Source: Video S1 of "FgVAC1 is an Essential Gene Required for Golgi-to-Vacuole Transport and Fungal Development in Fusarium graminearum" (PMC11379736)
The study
The authors examine FgVac1 in the plant-pathogenic fungus Fusarium graminearum. It is the homologue of yeast Vac1/Vps19/Pep7, a protein involved in vesicle-mediated vacuolar protein sorting. They study where it is in the cell and what happens to the fungus when its expression is lowered.

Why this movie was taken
It is part of the work on the location and behaviour of FgVac1 in living vegetative hyphae. FgVac1 carries GFP at its C-terminus (green) and is expressed from the Magnaporthe oryzae RP27 promoter in a wild-type background (strain Z-3639). Hyphae for GFP imaging were grown from conidia for 24 h in liquid complete medium with shaking. One panel, green channel only. The strain may also carry RFP-FgRab51, which is shown in a companion video; the paper does not say so for this file. The movie has 10 frames. The related figure uses one frame every 2 s, but the interval is not stated for this file. No clock or scale bar is visible in the frames supplied.

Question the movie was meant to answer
How is the FgVac1-GFP signal distributed in hyphae, and does that distribution change over time, and if so how?

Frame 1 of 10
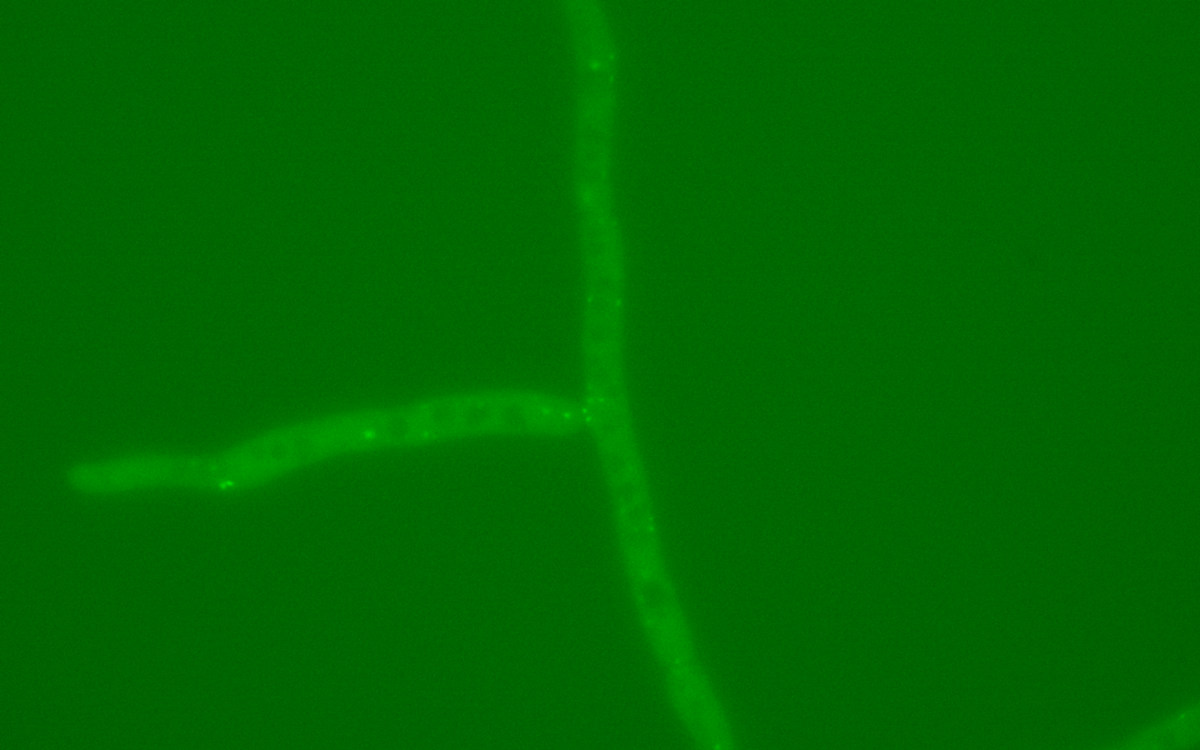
FgVac1-GFP is split between a cytosolic pool and small, discrete puncta in a hypha and its side branch. Yeast Vac1 is an endosomal tether: its FYVE domain binds PI3P, and it works with Rab5 (Vps21) and Vps45 in the fusion machinery for endosomes [PMC11168701], so Golgi-derived vesicles carrying vacuolar proteins can fuse there. FgVac1 probably works similarly, cycling between cytosol and endosome membrane. The companion video shows RFP-FgRab51 in this same hypha, and about three quarters of the clear FgVac1 puncta here lie on or next to a FgRab51 spot, against about a quarter expected by chance, so most are probably early endosomes.

The haze filling both hyphae would be unbound protein, perhaps enlarged by the strong RP27 promoter. Most of the round compartments that exclude it contain RFP signal in the companion video, so they are probably vacuoles; one in mid-branch lacks it and could be a nucleus. Their rims are not outlined, so FgVac1 is not visibly concentrated on these boundaries. Puncta are scattered along the trunk, several near its edges, with a cluster at the narrow branch base and brighter ones further along the branch; the branch's free end holds mostly diffuse signal.

In other filamentous fungi, kinesin-3 and dynein carry early endosomes both ways along microtubules [PMC4148197]. The series tests whether FgVac1 puncta travel like that or stay put; one frame cannot tell.

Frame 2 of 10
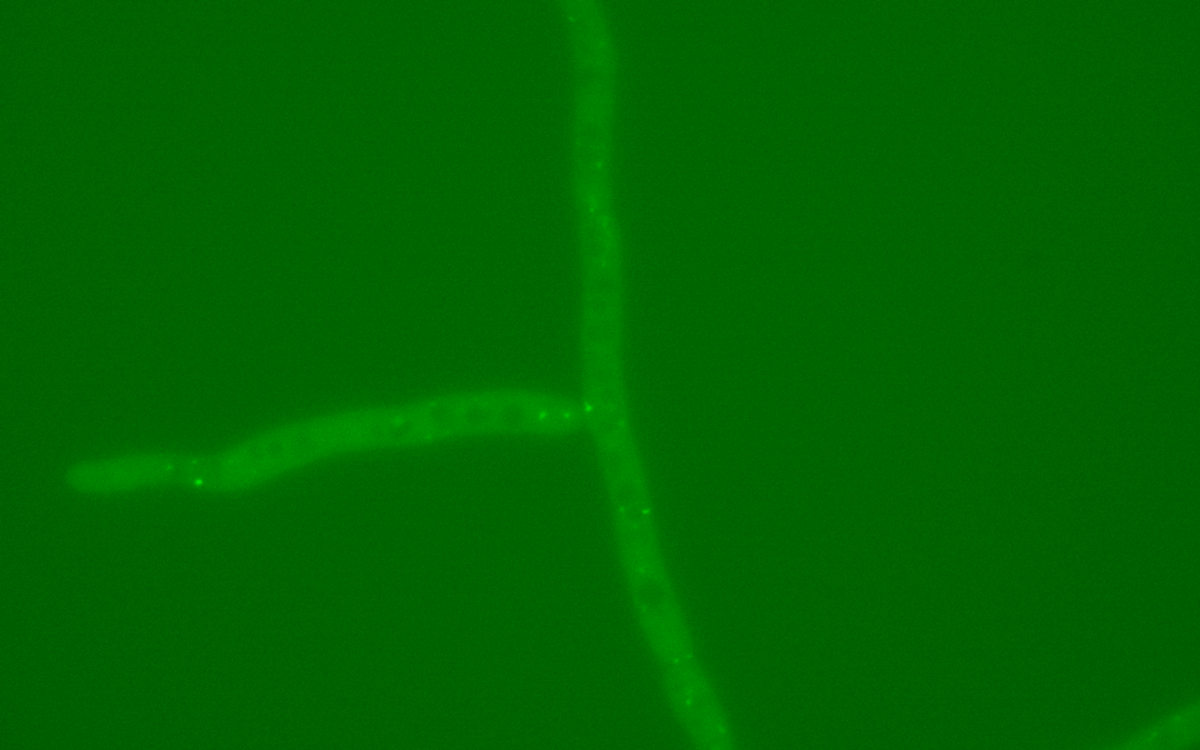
FgVac1-GFP puncta have rearranged within a single frame interval, while the cytosolic pool keeps the same distribution; it is about a tenth dimmer, along with the surrounding background, which points to bleaching rather than loss of free protein. The vacuole-like compartments in the branch keep nearly the same positions, so bulk cytoplasmic flow is unlikely to have carried the puncta. That fits motor-driven endosome transport, although loss of puncta from the focal plane, or FgVac1 leaving the membrane, could explain some disappearances.

The bright pair at the bend in the branch is gone, and a bright punctum now lies less than a hyphal width closer to the free end, with fainter ones nearby. It may be one of the pair moving tipward, but one step cannot prove identity. The bright mid-branch punctum has also left its place, and one arm of the trunk shows new spots while several in the other arm have vanished.

Puncta persist at the branch base, so FgVac1 structures probably include a slower or tethered group; a septum there might hold them up, but none is resolved.

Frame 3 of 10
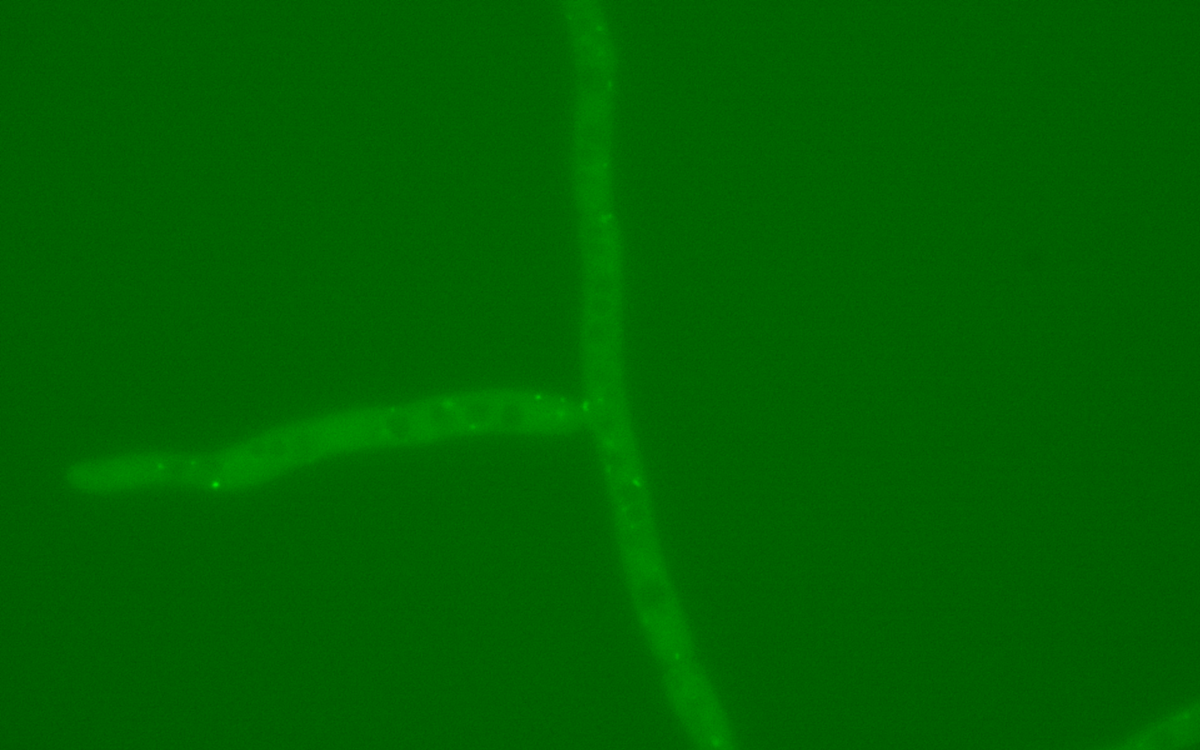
FgVac1-GFP structures keep moving independently of one another, and this step adds possible reversal. The brightest punctum near the branch's free end now lies about half a hyphal width back toward the bend. If it is the same structure that seemed to go tipward before, it has turned round, as early endosomes in other fungi do when kinesin-3 and dynein alternate. Two smaller puncta closer to the tip have hardly shifted, and the vacuole-like compartments remain in place, which again argues against bulk flow.

In the trunk, the bright spot near the junction is replaced by an elongated one still nearer to it, consistent with a move of under one hyphal width, though identity is uncertain.

The idea of a slow group at the branch base narrows to two structures: the punctum right at the junction, and one just inside the base, which is blurred and about half as strong, perhaps slipping out of focus. The third is replaced by spots along the branch edge. The two that stay may be tethered or confined by the narrow neck. The cytosolic pool dims slightly again but is distributed as before.

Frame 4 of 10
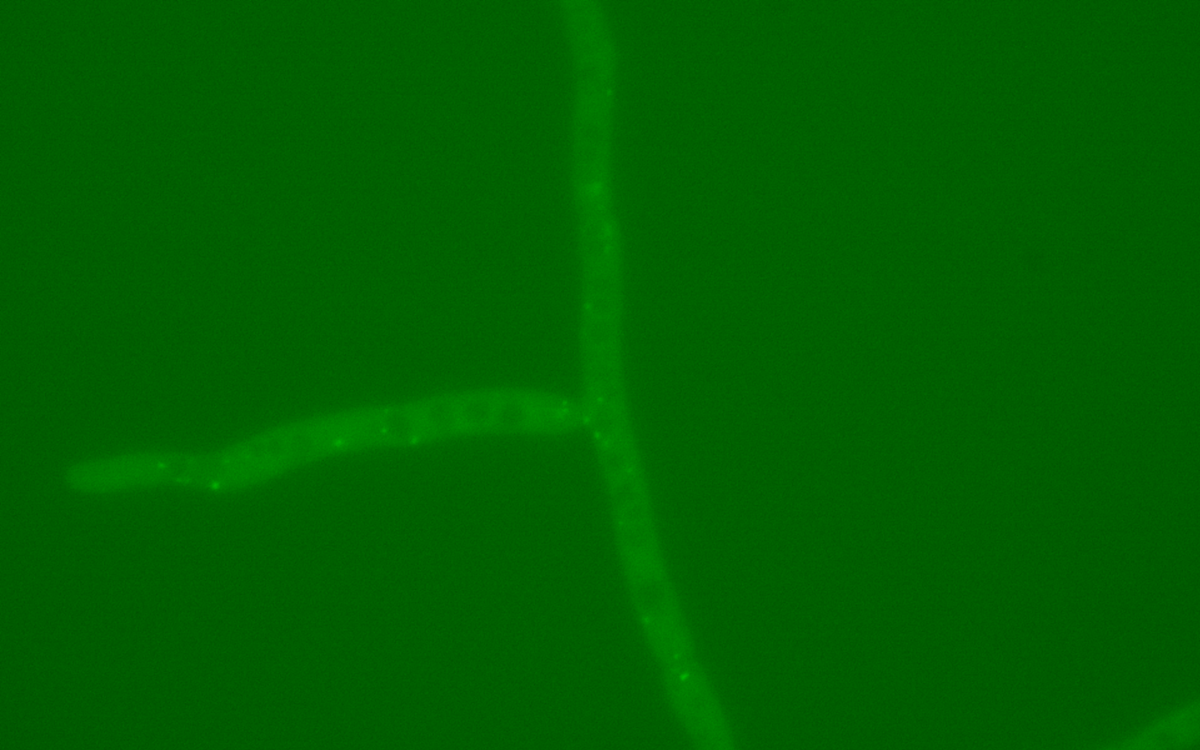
FgVac1-GFP structures now separate into mobile and paused groups within the same branch. The bright punctum at the bend and a smaller one nearer the tip are again at their places, and a faint punctum beside a vacuole-like compartment has shifted only slightly, while its two mid-branch neighbours disappear and others appear closer to the bend, mostly along the opposite edge. If these are the same structures, they moved tipward by roughly one to one and a half hyphal widths, probably on microtubules, but focal changes or exchange with the cytosolic pool could also explain the new pattern. The compartments stay put, so cytoplasmic streaming remains a poor explanation.

The bend punctum may be pausing after its suspected reversal, may have left and returned between frames, or may always have been a separate, slower structure.

At the branch base, a punctum remains just inside the branch. In the neck, the spot has shifted or been replaced by about a third of a hyphal width, and another lies just inside the trunk, which weakens my suggestion of firm tethering at the neck itself. Farther along the trunk, a newly bright spot lies close to an earlier faint one, so a long-distance run need not be assumed.

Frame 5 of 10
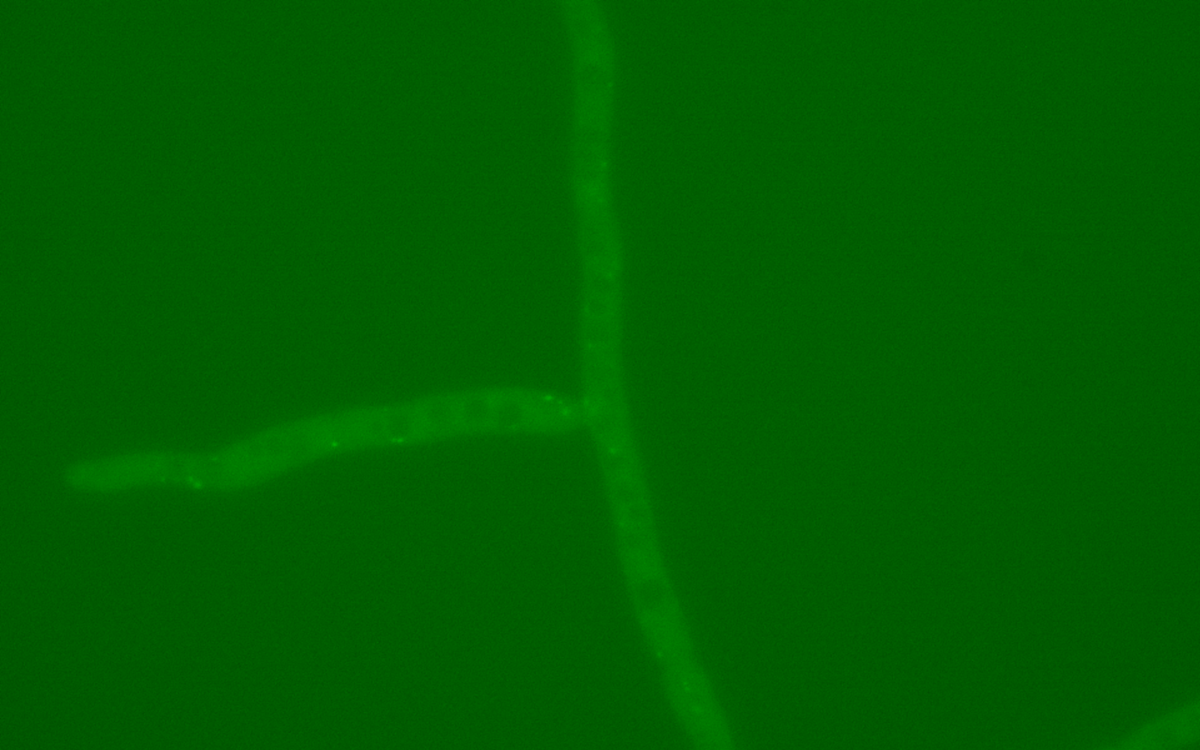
FgVac1-GFP structures switch between pausing and short movement, and some now sit side by side. The previously stationary punctum at the bend is gone; a bright spot with a close neighbour lies about half a hyphal width nearer the tip. If it is the same structure, it has resumed tipward travel, so its pause was temporary. Along one edge of the mid-branch, one punctum barely shifts while another is replaced by a tight pair beside a vacuole-like compartment, less than half a width tipward. Two endosomes may have met there, and a Vac1-type tether could help them dock, but neither fusion nor vacuole contact is resolved.

At the branch base, newly placed puncta line up along the shoulder, probably on a shared track or at the cortex, while the one just inside the base keeps its place. The bright spot in the neck has gone, so tethering in the neck itself now has little support. The bright trunk spot has also faded or left focus. The compartments stay put, again arguing against bulk flow, and the cytosolic pool keeps its distribution while it bleaches.

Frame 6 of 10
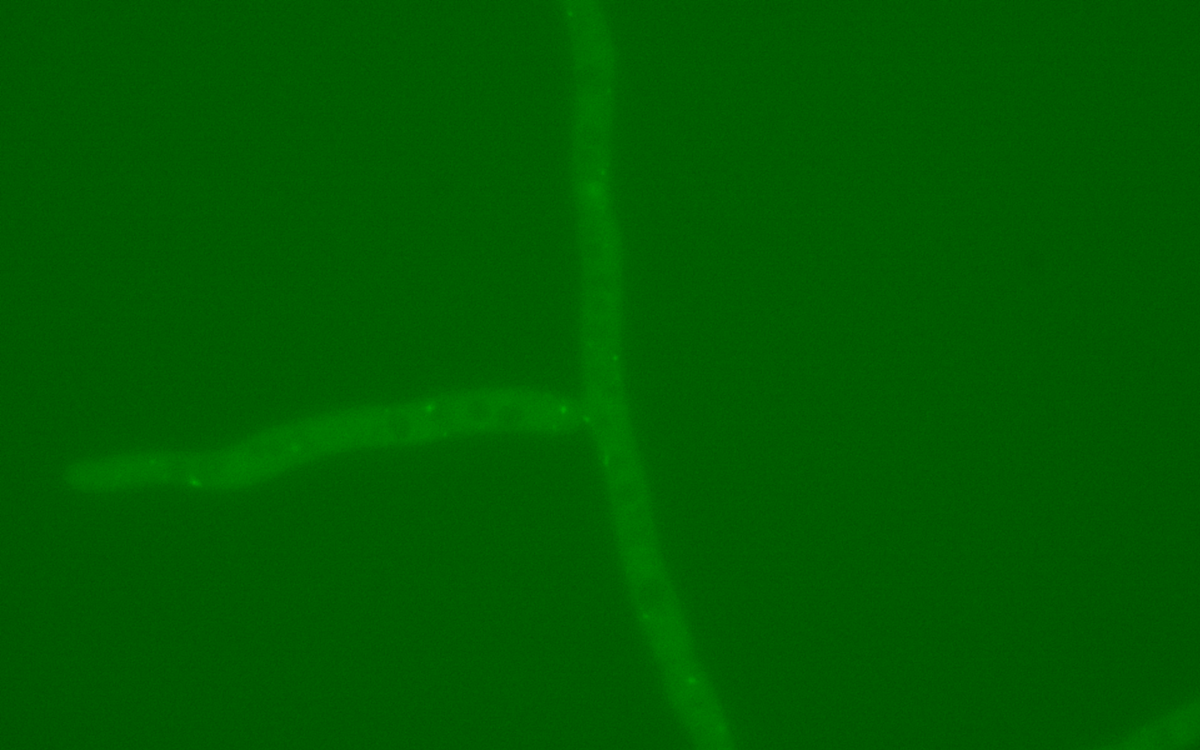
FgVac1-GFP structures near the tip pause while those in mid-branch are redistributed, so movement seems to be controlled one structure at a time. The bright punctum beyond the bend barely shifts, although its close neighbour is no longer distinct. The tight pair by the vacuole-like compartment is gone, which gives no support to lasting docking there. A bright spot now sits on the opposite side of the branch, about three quarters of a hyphal width closer to the base, with a fainter one nearby. These could be the pair, separated and travelling baseward on other microtubules, but new arrivals or a focal change fit equally well. The other puncta on the pair's edge and beside the compartments part company too: the one nearer the tip is gone, with a dimmer spot almost a width further tipward that may be its new position, while the faint one beside the compartment has not moved.

At the branch base, one punctum persists while its shoulder neighbours disappear, and a spot again occupies the neck. The neck is probably a passage or a repeated pausing site, though no crossing into the trunk is resolved. Trunk spots have also changed places, while the compartments stay put and the haze keeps its pattern, so selective endosome transport still explains this better than bulk flow.

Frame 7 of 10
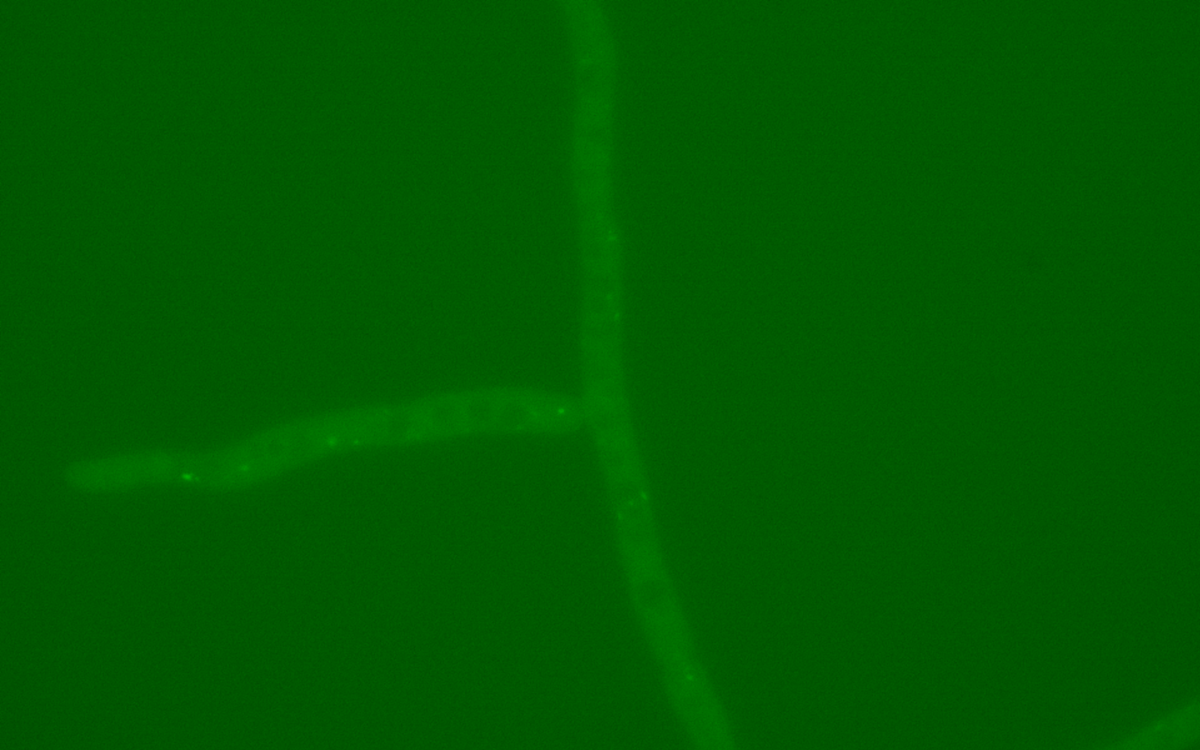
FgVac1-GFP structures in mid-branch change places again, possibly by tipward runs, while others stay parked, so transport still looks selective. The bright mid-branch punctum and its fainter neighbour are gone, and two puncta of more similar brightness now lie two to two and a half hyphal widths nearer the tip, along the opposite edge. They could be the same two endosomes travelling close together, but one sits within a fraction of a width of the place a punctum held in frames 4 and 5, so a return to a favoured site or a new arrival fits as well. A better candidate for a run lies ahead of them: the punctum that may have moved almost a width tipward before is now replaced by one just over another width further on, as if the same structure were still travelling that way.

The bright punctum beyond the bend creeps only slightly tipward. The one just inside the branch base holds its place, as it has throughout, and so does the faint one beside a vacuole-like compartment, which supports a paused group away from the neck; the neck's own spot has vanished. Several trunk spots now sit near the junction, but no crossing from the branch is resolved. The vacuole-like compartments have not followed the puncta, so streaming remains unlikely.

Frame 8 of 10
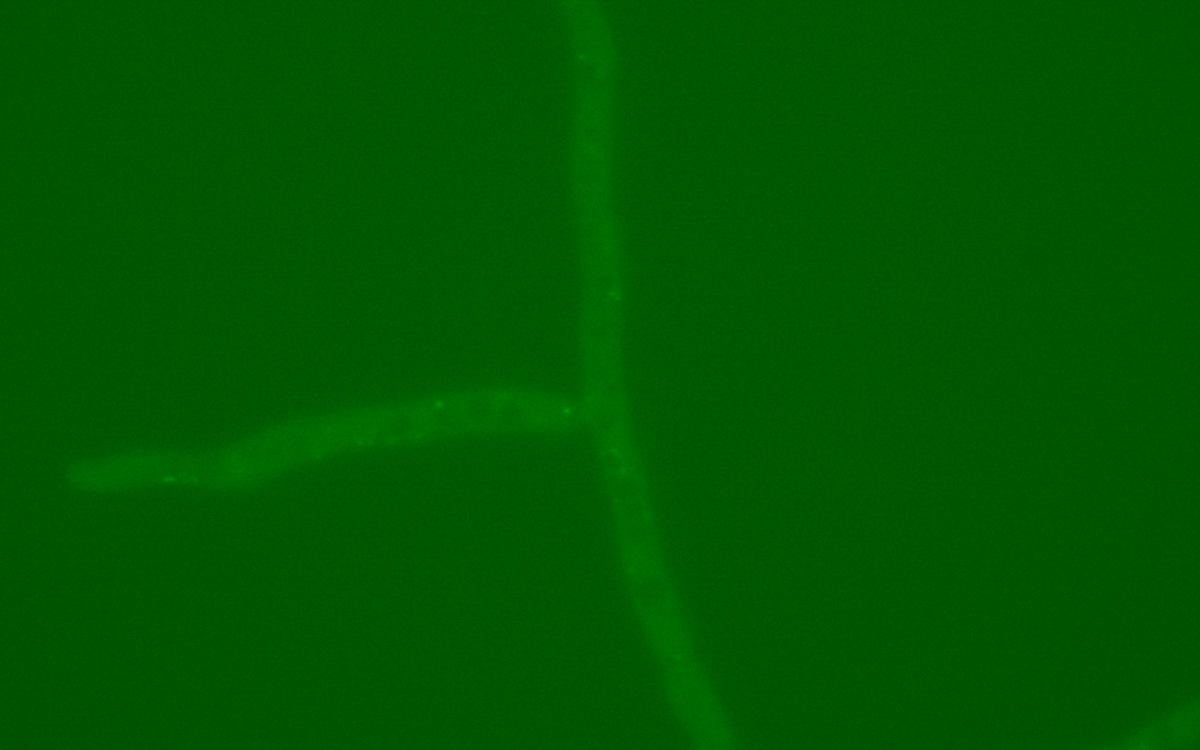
FgVac1-GFP structures again show one-by-one control, with an apparent baseward reversal in mid-branch beside structures that barely move. The brighter of the two lower mid-branch puncta is gone, and one of similar brightness lies on the opposite side, about two and a half hyphal widths baseward. If it is the same endosome, it turned round, probably by a change of motor or microtubule. However, it lies close to the bright spot's place two frames ago, so a structure there may simply have dropped out of focus and returned. Two faint spots remain near the other punctum's position. The punctum that seemed to be running tipward is no longer seen, so that run cannot be followed further, and the faint one beside a vacuole-like compartment has also gone after several frames in place.

Near the tip, the bright punctum advances by about half a width, with dimmer spots trailing it; these may be separate endosomes, or one structure stretching or dividing. The branch-base punctum holds again, supporting a paused group. Trunk spots now lie nearer the junction, while the vacuole-like compartments stay put.

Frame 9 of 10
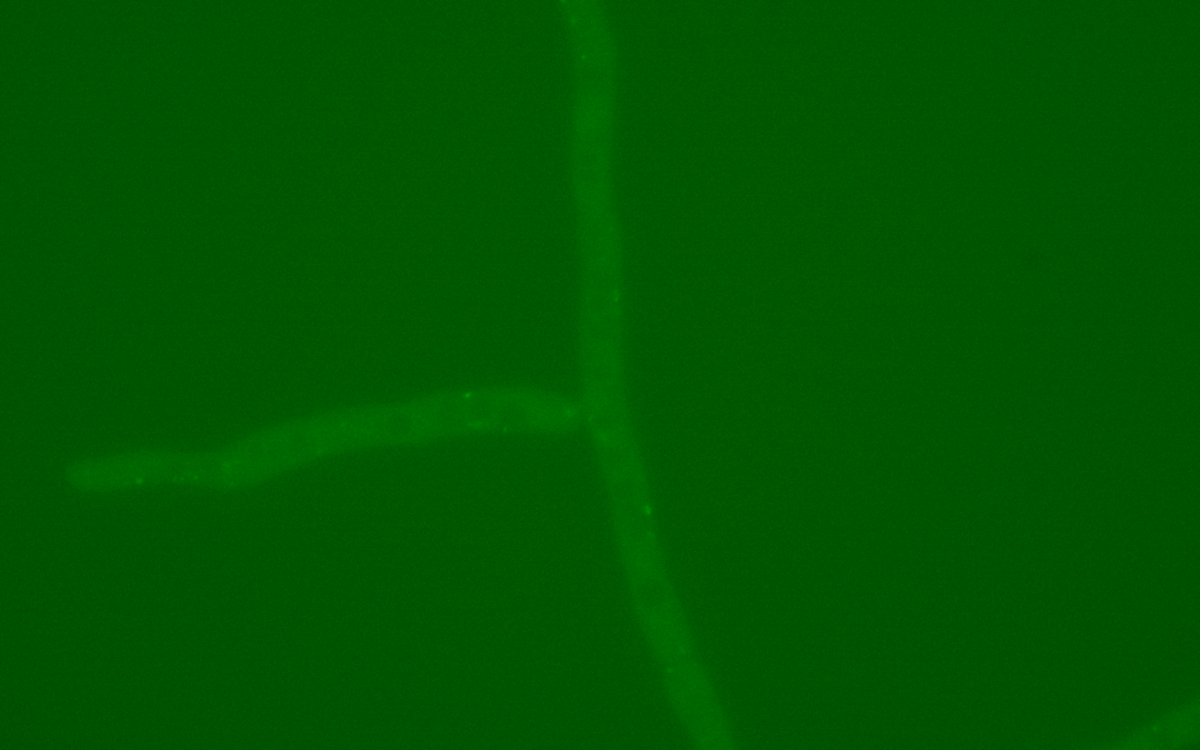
FgVac1-GFP structures move in opposite directions along the same branch, which a single cytoplasmic current would not produce. The bright mid-branch punctum now lies about two-thirds of a hyphal width closer to the base on the same edge, as if continuing baseward, which slightly favours the reversal I doubted last time. Near the tip, the leading punctum appears to advance by nearly a width, leaving its former trailing spots behind, so those were probably separate endosomes.

The faint puncta on the opposite mid-branch edge are gone, and an elongated signal with a small neighbour now lies beside the vacuole-like compartments, which have not moved. This could be an endosome pausing against a vacuole, two adjacent endosomes, or one moving during exposure; fusion is not resolved.

The branch-base punctum stays near its place but is dimmer and blurred, probably leaving focus. In the trunk, one punctum holds in one arm, while in the other a bright one appears at the edge. Faint spots already lay within a hyphal width of it, so it may be one of those brightening or coming into focus, or a short run away from the junction. A blurred spot also lies just inside the trunk beside the neck.

